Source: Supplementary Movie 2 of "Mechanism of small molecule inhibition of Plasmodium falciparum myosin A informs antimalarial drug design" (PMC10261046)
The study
The authors examine how KNX-002 interacts with PfMyoA, a Plasmodium falciparum class XIV myosin, using purified proteins, crystal structures and parasite growth tests.

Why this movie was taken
It is an in vitro motility assay, with no cells. Recombinant full-length PfMyoA is fixed to the surface of a nitrocellulose-coated flow cell through a biotin tag and neutravidin. Chicken skeletal muscle actin filaments, labelled with rhodamine-phalloidin, are added, then 2 mM MgATP. Only actin is fluorescent (bright on grey); the myosin is not seen. Single greyscale panel with black side borders, labelled "+ KNX-002". The compound is at 200 µM according to the movie description (the methods give 100 µM), in 1% DMSO, with 0.15% methylcellulose, at 30 °C. A separate movie shows the assay without KNX-002. Frame interval and scale are not given.

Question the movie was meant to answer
With KNX-002 present, how many actin filaments are on the PfMyoA surface, and how, if at all, do they move?

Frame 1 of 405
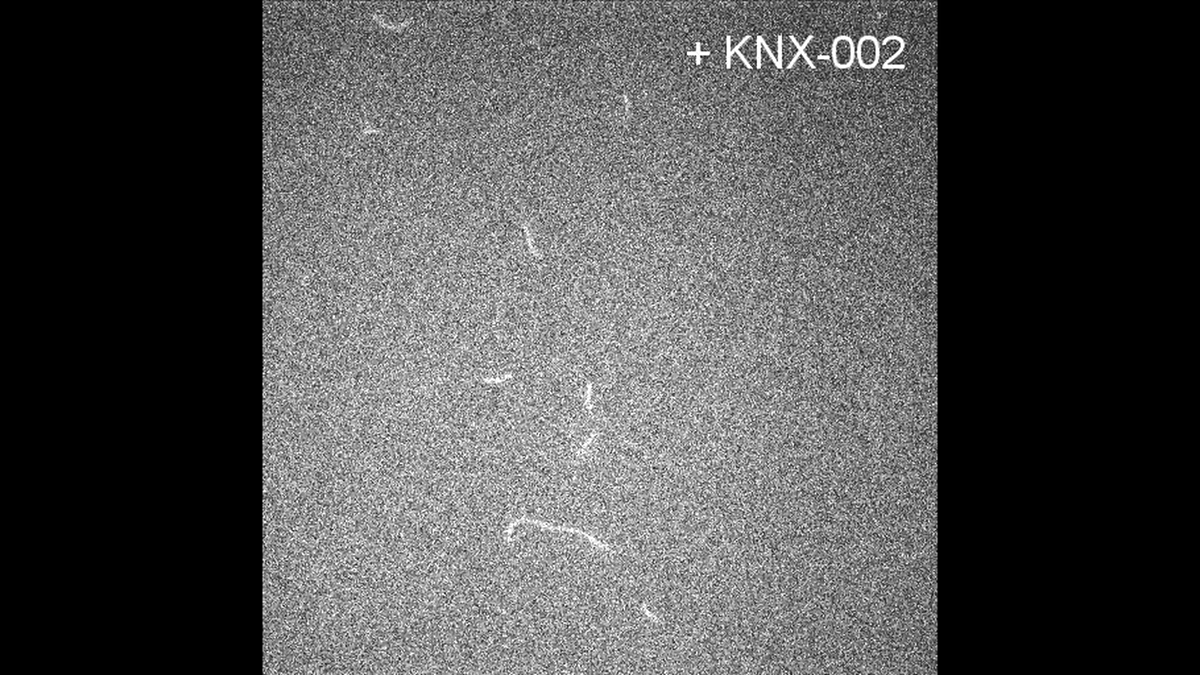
PfMyoA is the motor that, in the living parasite, sits under the plasma membrane and drives actin rearward, powering gliding and host-cell invasion. Here the geometry is reduced to its essentials: motors are tethered to the glass by biotin and neutravidin, and phalloidin-stabilised skeletal actin lies over them. Normally each head binds ATP and lets go of actin, hydrolyses it, rebinds, and swings its lever arm as phosphate and ADP leave. Many heads doing this in turn slide a filament smoothly along its own axis. The test is whether KNX-002 changes how well the heads hold actin, how they push it, or both.

At the start, the motor surface carries few filaments: nine are discernible, eight short ones and one long filament with a hooked end. The movie taken without KNX-002 opens with about 100 filaments in its field, so sparse actin is not usual for this assay. It suggests that heads here spend little time strongly attached, although how much actin was added or washed away could differ between the two chambers. Being in focus does not prove attachment either, because methylcellulose keeps even weakly held filaments near the surface. The hook shows a filament bent along its length, which thermal bending, uneven attachment or earlier sliding could each produce. One frame cannot show whether any filament is moving.

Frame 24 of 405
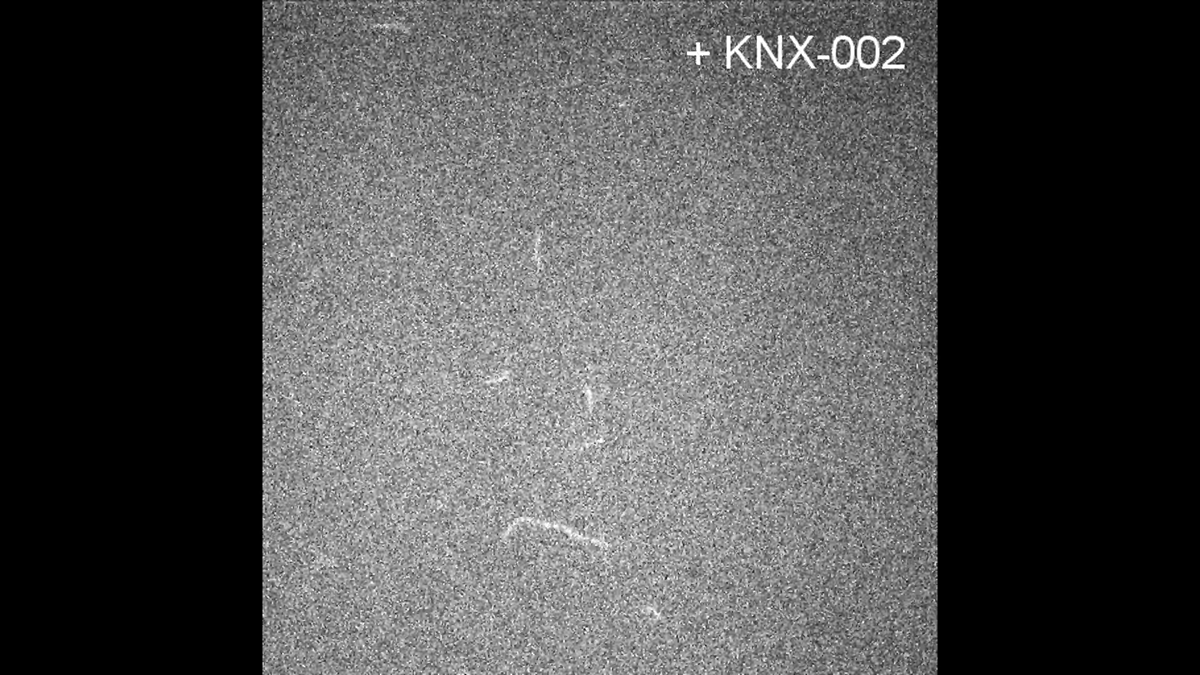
PfMyoA is not producing clear sustained sliding over this interval: the actin filaments bend and pivot but stay close to where they began. The long filament keeps its place while its hook opens, and its opposite end swings aside and then back, a reversal that suits thermal motion better than steady one-way pushing. Short filaments also change angle, and the curved one near the upper edge straightens without travelling along its axis. The pose changes arrive in jumps because the movie repeats exposures, so they are not motor steps.

This mobility argues against tight binding along whole filaments. Probably only a few heads, or weak and brief contacts, hold each one, while methylcellulose limits its escape. Very slow sliding remains possible, since only about three distinct exposures are available. Two short filaments in the upper part have faded or are no longer discernible; they may have detached, tilted out of focus or bleached.

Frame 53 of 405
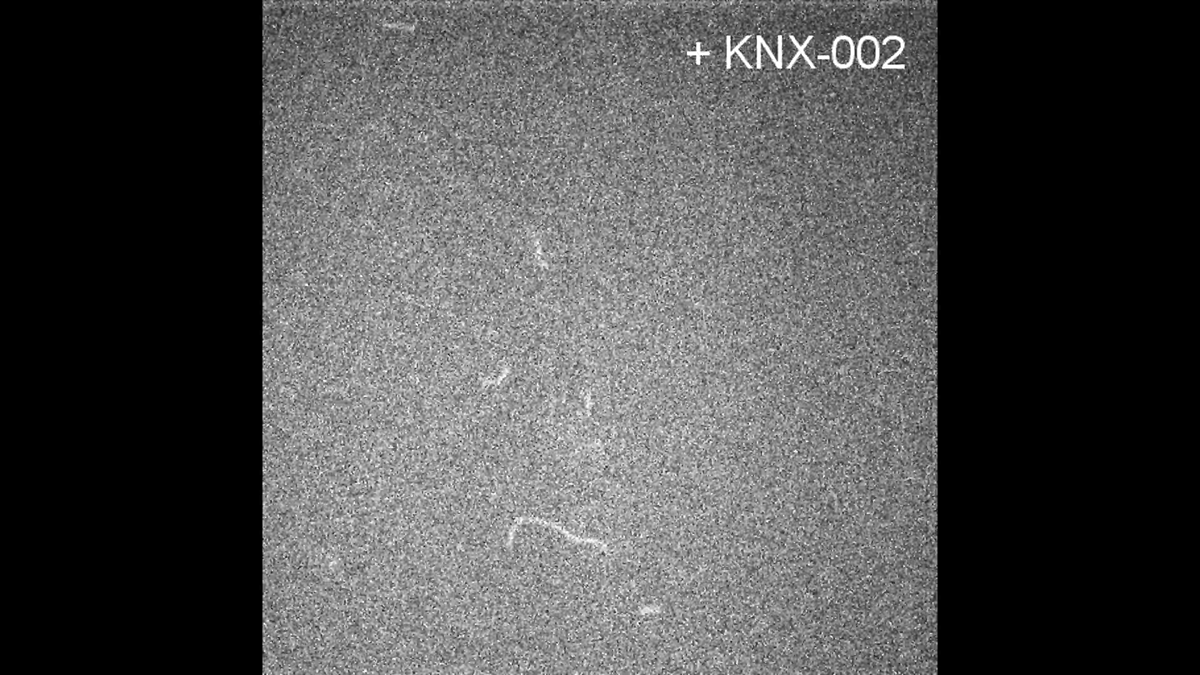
The PfMyoA surface still holds these actin filaments in place without driving them forward. On the long filament the bend near the hook stays put while the hooked end swings back inward, partly undoing its earlier opening, and the stretch beyond the bend becomes wavier. In a filament sliding along its axis, the body would follow the path of its leading end; here the segments flex while the far end barely moves. That suits thermal bending between a few contacts, possibly one near the bend, though those heads cannot be seen.

The short filaments also bend or pivot in place. The one near the upper edge shifts slightly along its axis, but this single small displacement cannot be told from thermal wandering. A short filament above the long one has blurred into a faint patch, probably because it moved during the exposure or rose out of focus, consistent with weak attachment. About six filaments remain distinct. All this rests on one new exposure, so slow sliding is still not excluded.

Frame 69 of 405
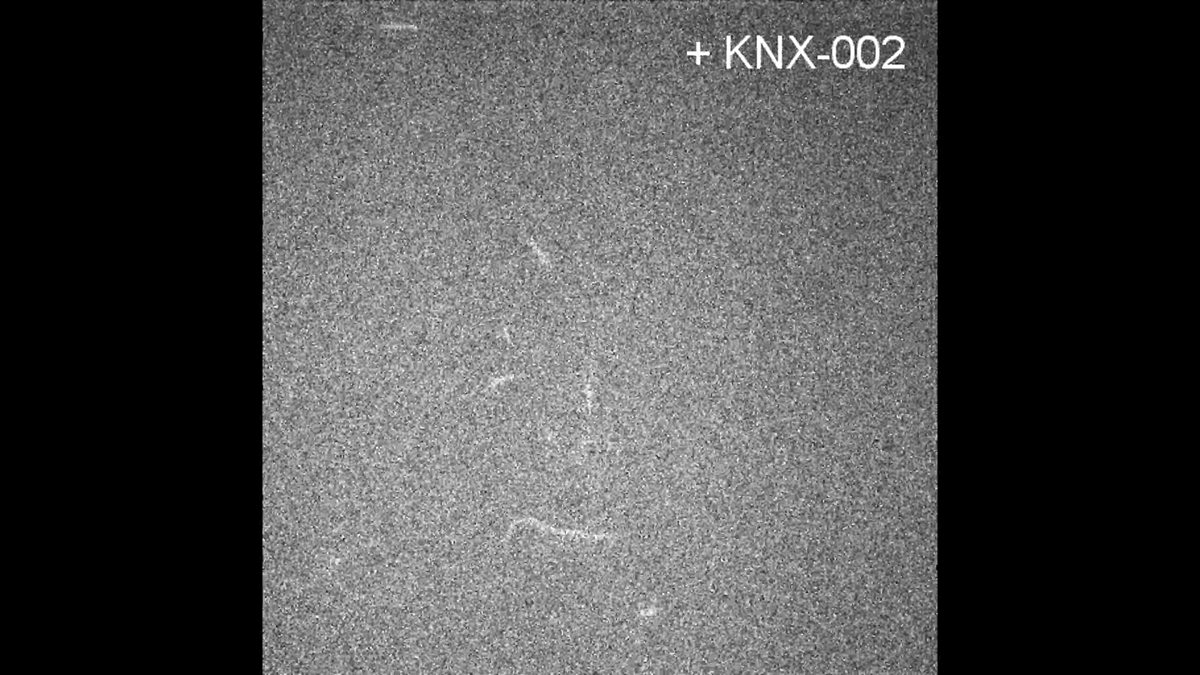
PfMyoA still holds these filaments loosely without carrying any of them along, and actin now also exchanges with the focal layer. A short filament absent at the previous time point appears just above another short one, then persists at a new angle in the next exposure. It most likely diffused down to the surface and was caught or confined there, so some filaments lost earlier may have left the focal layer rather than bleached, though this need not be one of them. About seven filaments are now distinct.

The long filament keeps its bend in place while its far end swings sideways. The short filament below it tilts and then turns back, a reversal that fits thermal pivoting about a weak contact rather than directed pushing. The filament near the upper edge flexes into a shallow V and straightens with little net shift. With only two new exposures, very slow sliding stays possible, but no filament has advanced steadily along its axis.

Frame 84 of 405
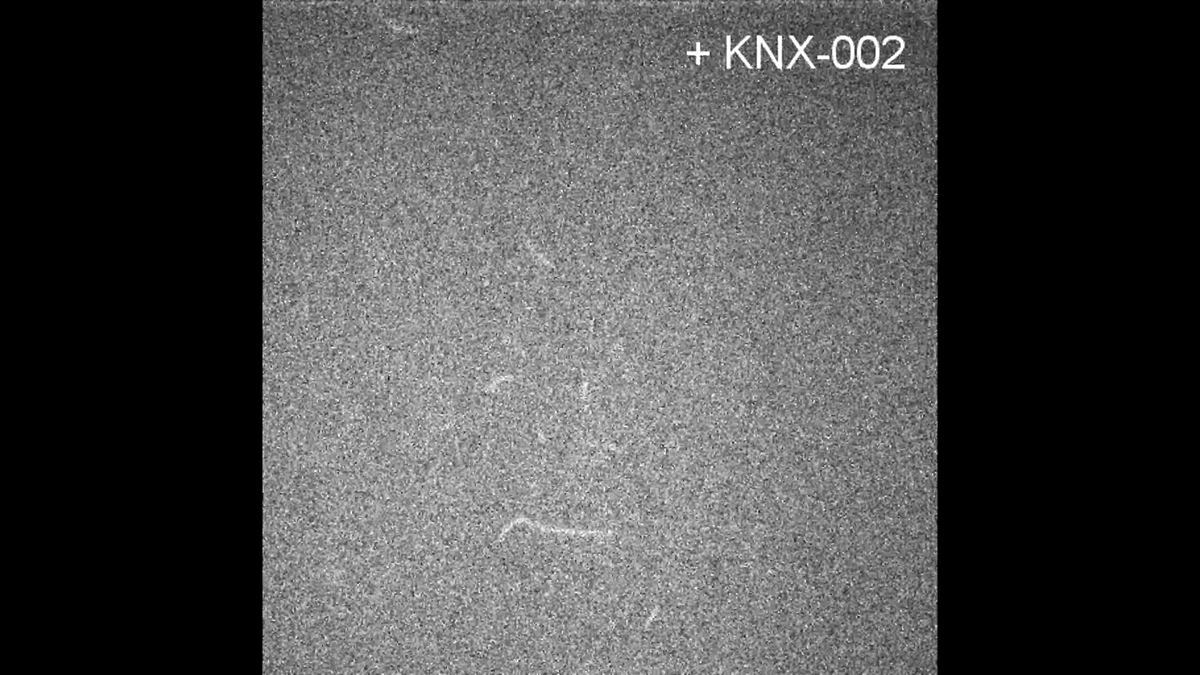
PfMyoA still gives these filaments no sustained push: across the one new exposure they reorient where they are, as thermal motion about weak contacts would produce. The lowest short filament changes most, from a compact spot to a thin, steeply angled line near the same place. It was probably tilted out of the surface plane or swinging during the earlier exposure, which suggests at most one loose contact, since several bound heads would fix its angle.

On the long filament, the hooked end swings outward again while the body flattens and the far end barely moves, so earlier flexing is relaxing without travel along the axis. The filament near the upper edge tilts and blurs.

The short filament that had recently appeared is no longer distinct, so its stay was probably brief, consistent with weak capture, though blurring or defocus could also hide it. About six filaments remain discernible, and very slow sliding is still not excluded.

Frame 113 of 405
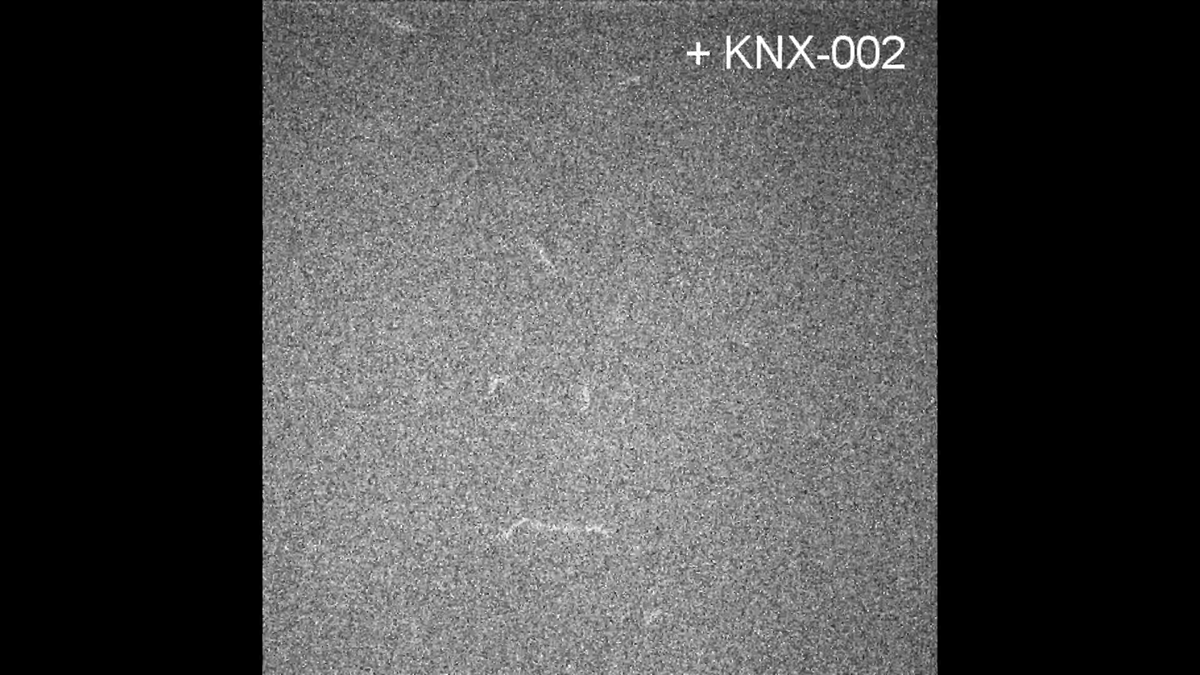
PfMyoA still lets these filaments fluctuate near their sites rather than carrying them, and the single new exposure adds further signs of loose tethering. The lowest short filament blurs and shortens from a thin, angled line into a small wedge at the same site, still oblique. This suggests it swivels or tilts about roughly one contact, since a pushed filament would have left that site.

The long filament's arch flattens and its far stretch becomes wavier, yet both ends stay almost where they were, so thermal bending between a few weak contacts still explains it best. Of the two short filaments above it, one folds into a sharper kink and the other curves, neither moving away. The filament higher up is the exception: through small back-and-forth steps it now lies almost half its length from where it began, mostly along its own axis. Diffusion along the axis, a slight flow or weak residual pushing could each do this.

A faint short filament is now discernible near the upper edge, probably arriving from solution or returning to focus, bringing the count to about seven. Actin exchange near the surface therefore continues without directed sliding, although very slow sliding would still be hidden by these fluctuations.

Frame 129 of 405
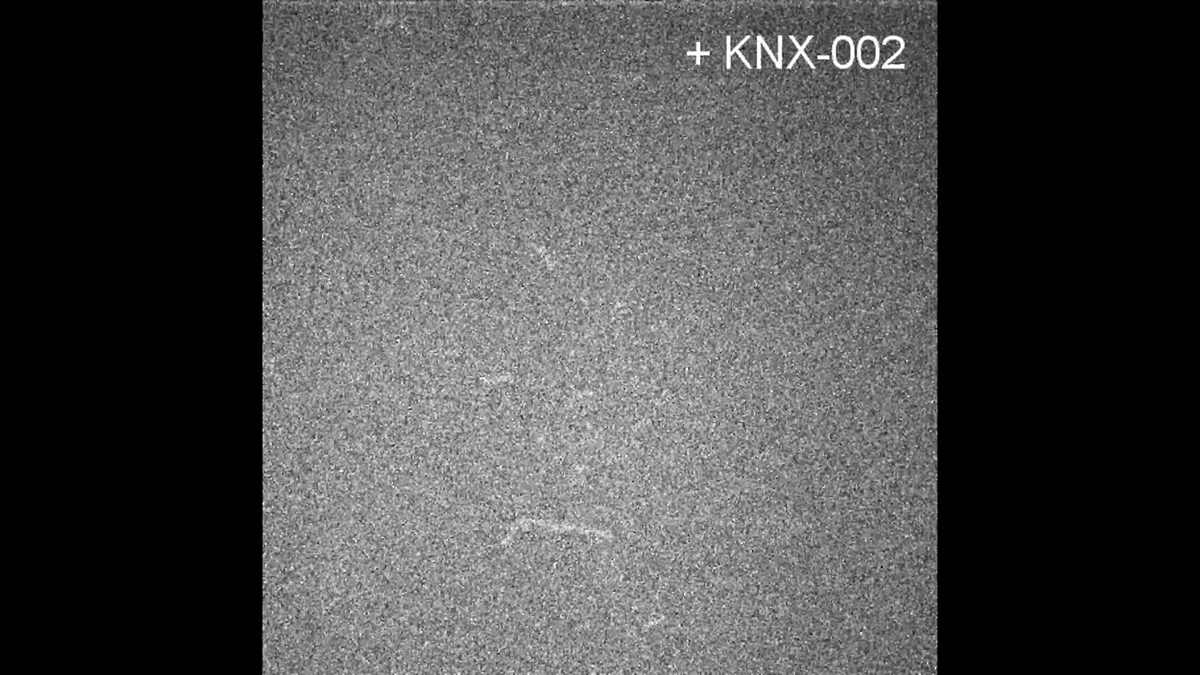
PfMyoA again lets actin rotate and flex in place, and over two new exposures the two short filaments above the long one show this most clearly. One opens from a kink into a nearly straight line, then levels out; the other swings from steep to oblique, then becomes a compact, almost level streak, perhaps partly tilted out of the surface plane. Each stays near its original site, so one or a few flexible contacts probably hold it; heads gripping along its length would prevent such turning, and productive pushing should carry it away.

The long filament straightens beyond its persistent bend while the hooked end swings outward again and the far end shows no net advance. The lowest short filament sharpens from a blurred wedge back into a line and then turns toward level, a further sign of swivelling.

The filament at the upper edge blurs into a patch and the faint arrival near it fades to a haze, consistent with weak retention or defocus. About six filaments remain, without resolvable sliding.

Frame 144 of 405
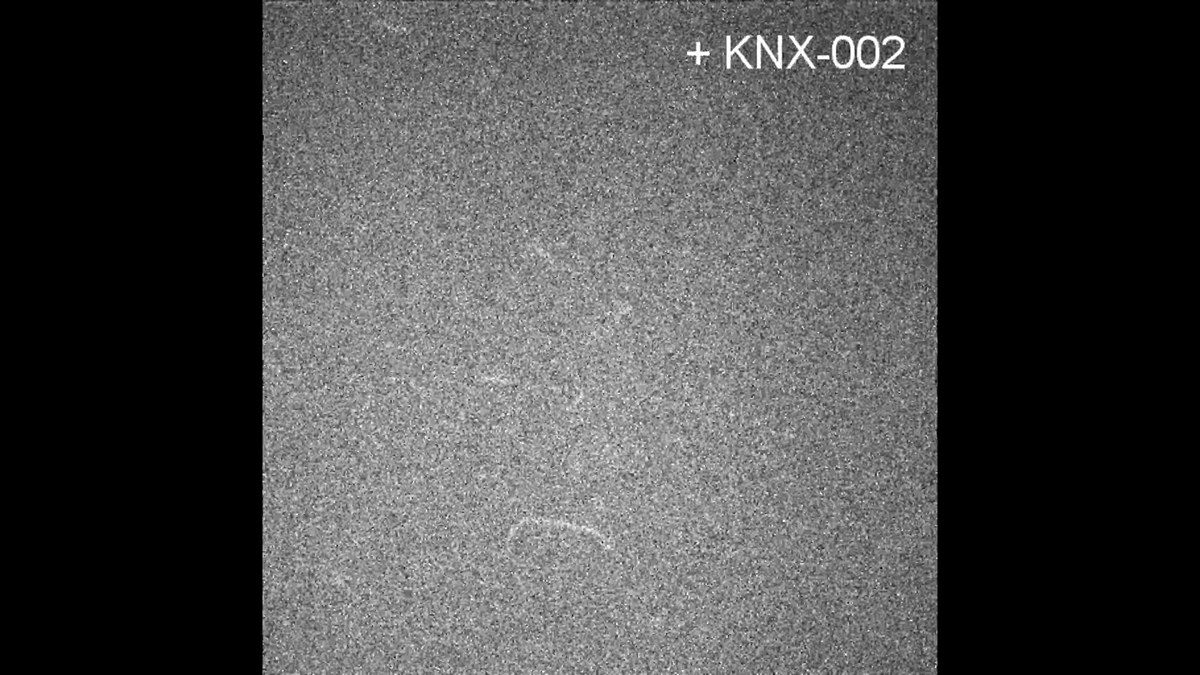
PfMyoA still leaves the actin to flex rather than sliding it, and the one new exposure shows the long filament changing shape without going anywhere. Its nearly straight body relaxes into a smooth arch as the hooked end swings inward again and the far end dips sideways. The once-sharp bend is now rounded but stays in place, so a contact there remains possible, though curvature alone does not require one. Neither end advances along the filament's path, as processive sliding would demand.

Of the short filaments above it, the compact, level one turns steep again near its site, reversing its previous swing and supporting a loose pivot, while its neighbour only tilts slightly. The filament at the upper edge sharpens from a patch back into a line, so its earlier blur was probably motion or defocus rather than loss. In the middle of the field, a short curved filament becomes distinct where only a faint spot lay before; it has probably settled from solution or tilted into the surface plane. The lowest one fades to a barely discernible spot; it may have tilted, left focus or detached. Roughly six filaments remain, with very slow sliding still unexcluded.

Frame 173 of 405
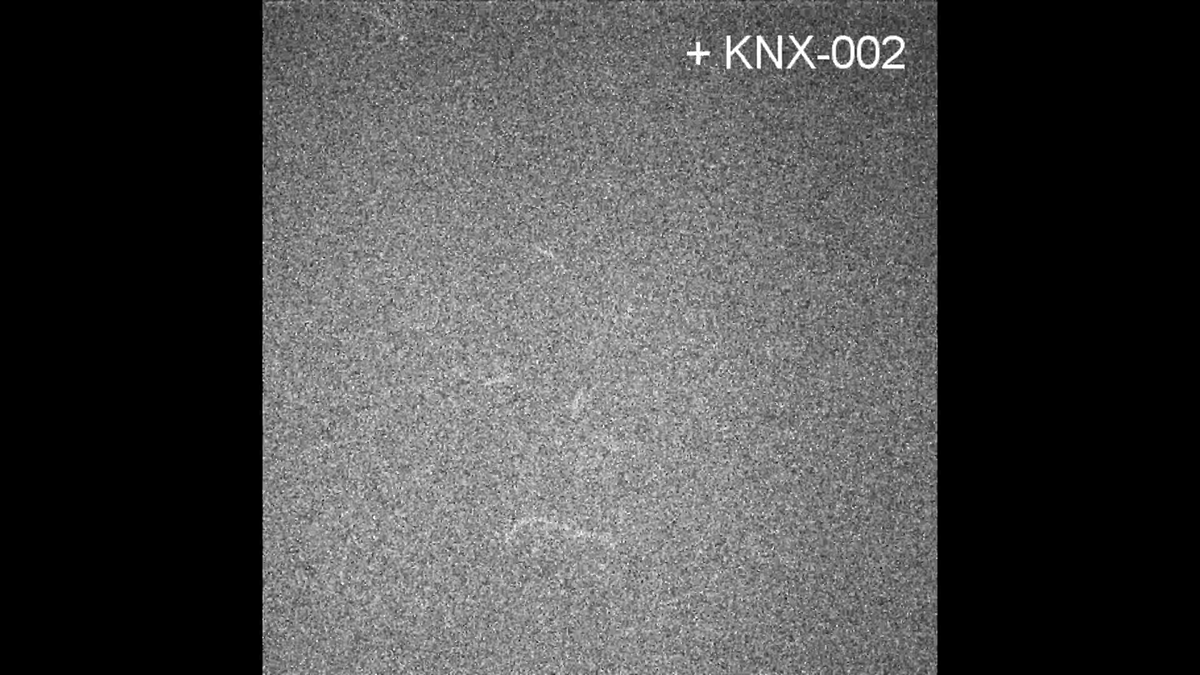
PfMyoA still leaves the actin fluctuating in place: in the one new exposure, the long filament relaxes from its arch into a shallow S without travelling. Its hooked end opens outward again and its mid-body sags, while its far end stays near its earlier position. This is another reversal of the last shape change, as expected from thermal bending between sparse, weak contacts rather than directed pushing.

Of the two short filaments above it, the steep one straightens and the nearly level one tilts slightly, both at their previous sites; another higher up hardly changes. The lowest filament is no longer discernible, the upper-edge filament is again diffuse, and a faint patch in the middle of the field has nearly vanished. About five filaments remain distinct, consistent with poor retention. The long filament is also dimmer, so bleaching or defocus could contribute to these losses, and very slow sliding is still not excluded.

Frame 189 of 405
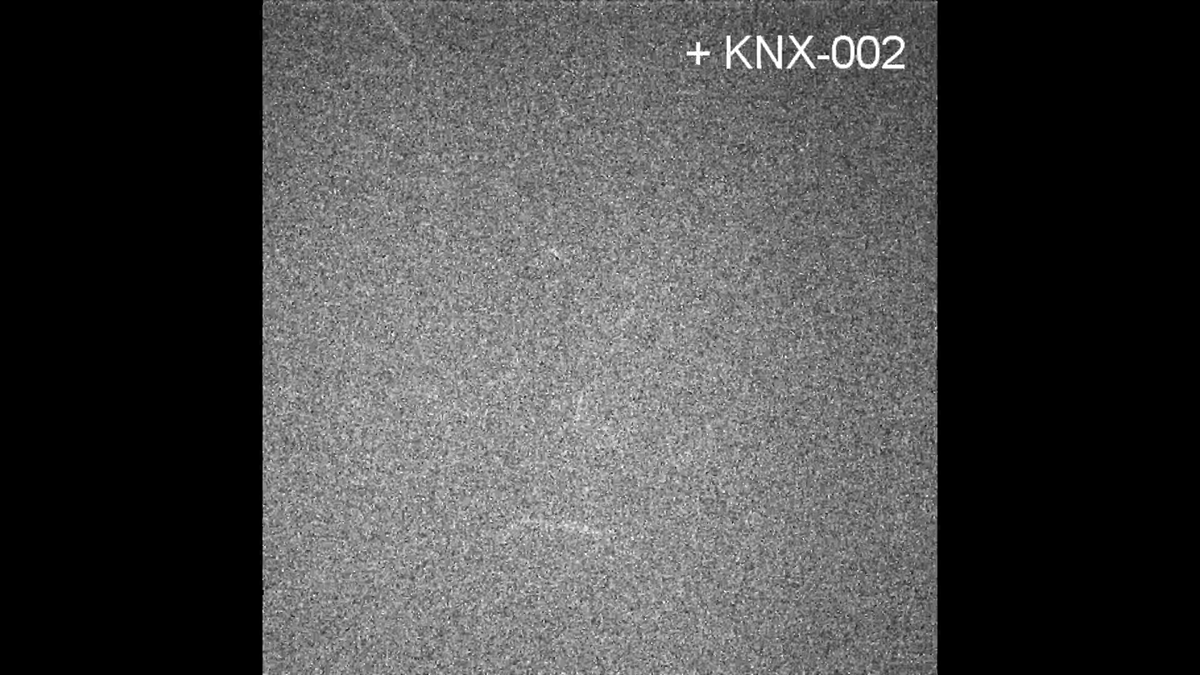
PfMyoA still does not drive the actin forward, and over two new exposures the surface keeps fewer distinct filaments. The long filament's hooked end first curls in more sharply while its body straightens; then the hook almost fades from view and the dimmer body stays in place. That end has probably swung or lifted out of focus, since sliding would have carried the rest of the filament along the same path.

The steep short filament blurs to near invisibility and then reappears as a thin line at its old site, as a loosely tethered filament would. A compact spot beside it is present in only one exposure, probably actin passing briefly through the focal layer. The nearly level neighbour persists and then is lost, so it may have detached, though dimming across the field means bleaching or defocus could hide it. The upper-edge filament sharpens again. About four filaments remain discernible; very slow sliding is still not excluded.

